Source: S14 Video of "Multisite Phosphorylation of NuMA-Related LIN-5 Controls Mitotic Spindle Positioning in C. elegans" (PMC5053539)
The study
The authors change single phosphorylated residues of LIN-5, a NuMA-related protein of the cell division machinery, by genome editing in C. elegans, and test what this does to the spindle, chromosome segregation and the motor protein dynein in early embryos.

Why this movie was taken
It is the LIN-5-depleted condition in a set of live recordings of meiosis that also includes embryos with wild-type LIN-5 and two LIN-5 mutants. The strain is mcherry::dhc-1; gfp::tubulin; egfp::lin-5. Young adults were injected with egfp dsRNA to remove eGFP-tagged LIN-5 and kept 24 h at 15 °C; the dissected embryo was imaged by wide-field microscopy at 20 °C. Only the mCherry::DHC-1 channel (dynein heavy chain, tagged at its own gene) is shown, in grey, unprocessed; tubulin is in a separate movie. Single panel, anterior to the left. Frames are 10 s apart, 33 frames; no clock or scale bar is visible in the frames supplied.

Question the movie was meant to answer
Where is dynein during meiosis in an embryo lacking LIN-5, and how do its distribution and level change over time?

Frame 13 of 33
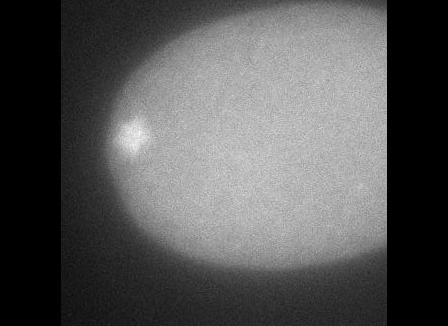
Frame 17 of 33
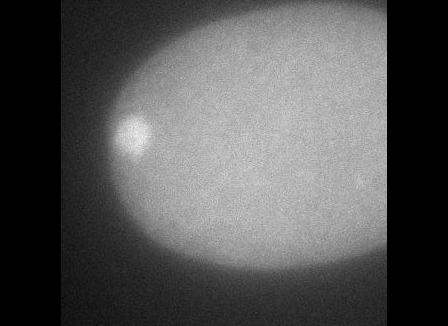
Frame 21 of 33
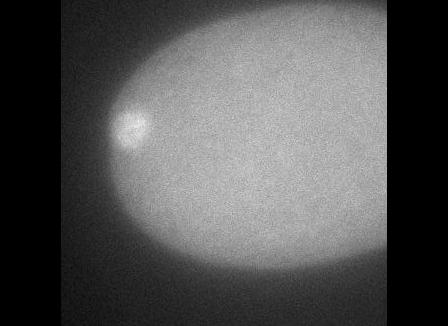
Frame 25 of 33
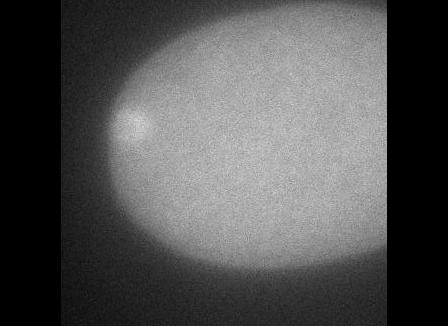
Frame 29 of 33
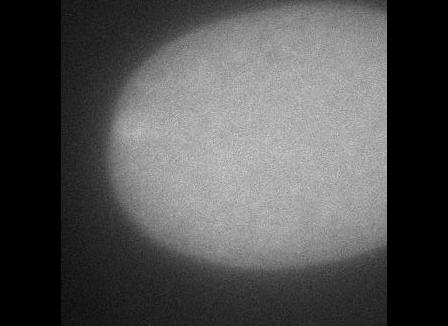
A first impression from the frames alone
LIN-5-independent dynein pool disperses as the spindle shortens, with no polar caps replacing it. Seen: mCherry::DHC-1 fills the spindle as one mass through frame 20. It then fades from frame 21 until only a faint patch remains by frame 28, and no paired bright ends appear. From the earlier notes: the tubulin recording shortens over the same frames, and the wild-type recording forms caps at this stage. Established: LIN-5 and ASPM-1 concentrate dynein at oocyte spindle poles around anaphase. Inference: dynein is held in two successive ways. An early spindle-wide pool is released near anaphase whether or not LIN-5 is there to capture it, so LIN-5 may catch motor that another site is letting go. This handover idea goes beyond LIN-5 simply adding polar dynein, and this recording cannot separate handover from two independent pools.

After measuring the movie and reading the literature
Dynein fades from LIN-5-depleted spindle without polar caps
In one filmed worm egg lacking LIN-5, the motor protein dynein spreads over the meiotic spindle and then fades as the spindle shrinks, instead of gathering at its two ends; the source paper already states this, and the extra idea that dynein is handed from one holder to another is not tested by these movies.

The origin of cap dynein, on which the handover idea rests, is untested: it needs marked dynein. What follows is one LIN-5-depleted and one wild-type embryo, plus two mutants examined for caps.

In C. elegans oocytes dynein first coats the meiotic spindle and then gathers at both poles as the spindle shortens at anaphase; LIN-5 and ASPM-1 are known to be required for the polar step. The first reader saw the diffuse dynein fade without caps in a LIN-5-depleted embryo.

The observation holds (1 of 1). Dynein at the spindle centre falls from 0.42 of cytoplasm at frame 16 to 0.36 at frame 20 and 0.18 at frame 28, with noise near 0.02 and cytoplasm changing about 1% over frames 20-28. Tubulin shows shortening from about frame 17, with density still high at frame 24, so bleaching and focus do not explain the early loss. A two-ended brightness score stays at or below 0.035, inside the wild-type pre-cap range, against 0.127-0.179 for wild-type caps at frames 23-27 (images). Two of two mutant movies also fade without visible caps, one cut short. Tilt is possible, but superimposed caps should brighten the spindle and the brightest pixels only dim.

Much of the fade is a shrinking scaffold: summed tubulin halves over frames 20-28. Scaffold loss alone is insufficient in this embryo, because at equal core tubulin the dynein/tubulin ratio is 0.233 at frame 4 but 0.128 at frame 28, and 0.210 at frame 16 but 0.127 at frame 25. Against this, the ratio already drifted down before anaphase, and the drop is smaller in wider discs.

Handover is permitted, not shown. In wild type the middle dims as caps brighten and the total is flat for three frames (22-24), as relocation predicts; but the total falls from 343 at frame 20 to 259 at frame 26. Exchange with cytoplasm or two independent pools remain as good. Saturated wild-type tubulin prevents a fair comparison of ratios.

The source paper states the finding outright: normal diffuse association, then gradual loss from the anaphase spindle instead of polar accumulation. Fig 7B counts focused DHC-1 in 10/11 wild-type and 0/10 depleted embryos. The nearest other paper opened, PMC8963883, gives the normal sequence and a kinetochore population remaining after lin-5 RNAi. What is left is a single-embryo kinetic hint, so I score this as already in the source paper.

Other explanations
1. Microtubule loss alone carries dynein away. For: summed dynein and tubulin fall nearly in parallel. Against: the core ratio falls at matched tubulin. About 20% as sole cause.
2. Two independent pools; caps load from cytoplasm while the diffuse pool disperses separately. For: diffuse dynein is lost with or without LIN-5. Against: only the brief flat wild-type total. About 35%; not excluded.
3. One rapidly exchanging pool that concentrates at poles only when LIN-5/ASPM-1 retains it, needing no release from another site. About 30%; not excluded. Rivals 2 and 3 compete with relocation (30%) over where cap dynein comes from.
4. End-on or tilted view hides caps. For: the depleted spindle looks rounder (axes about 32 x 25 px versus 43 x 26 in wild type), so tilt is real or poles are splayed. Against: superimposed caps should brighten a wide-field image, but the brightest pixels fall steadily; 0/10 in the paper. About 5%.
5. Bleaching or focus drift. Against: cytoplasm and tubulin density hold to frame 24. Under 5% for frames 20-24; focus may contribute later.

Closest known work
Nearest: PMC5053539 (source, opened): same observation, same movie, with counts. Left over: the kinetics and dynein/tubulin ratio, from one embryo.
PMC8963883 (opened, Cavin-Meza 2022): dynein weak on forming and bipolar spindles with slight pole enrichment, strong at poles in early anaphase, less by late anaphase. Degrading dynein in lin-5 RNAi oocytes adds no new defect except removing the kinetochore population, so a LIN-5-independent kinetochore pool is already in print. Differs: no decay kinetics after lin-5 RNAi in the passages read.
PMC4481507 (opened, Muscat 2015): diffuse dynein through metaphase, then concentration at poles, plus a chromosomal pool. No LIN-5 depletion in the passages read.
Cited there, not opened: van der Voet 2009 (LIN-5/ASPM-1 target polar dynein in oocytes), Ellefson and McNally 2009 and 2011, Crowder 2015. PMC7577052 (Danlasky 2020) and PMC3216336 (id guessed from memory) were not available. These unread papers could already hold the kinetics.

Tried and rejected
- Simple ring background was biased near the cortex; replaced by a depth-matched cytoplasm profile.
- Wide discs: sham discs in the depleted movie read 17-106 from frame 20 on, close to the late sums, so late 22-26 px totals and ratios are weak, including the 39% figure.
- Background-free regression of dynein on blurred tubulin: slope falls 0.203 to 0.082 (frames 16-28), in the same direction, but the offset rises to about 0.1 at frames 20-25, so dynein no longer follows tubulin shape and the slope overstates the loss. Best blur was 3 px (depleted) and 4 px (wild type): dynein is broader than tubulin.
- Wild-type core ratio also falls (0.150 at frame 20, 0.120 at 28, 0.086 at 36), but tubulin is saturated in up to 27% of core pixels at frames 20-32 (up to 36% of the spindle mask), which biases that ratio upward; no quantitative genotype comparison is claimed.
- Testing handover by aligning decay curves: one embryo each, different tilt, meiosis I or II unknown; rejected.
- Late crescent as a weak cap: one-sided and near background; unresolved.

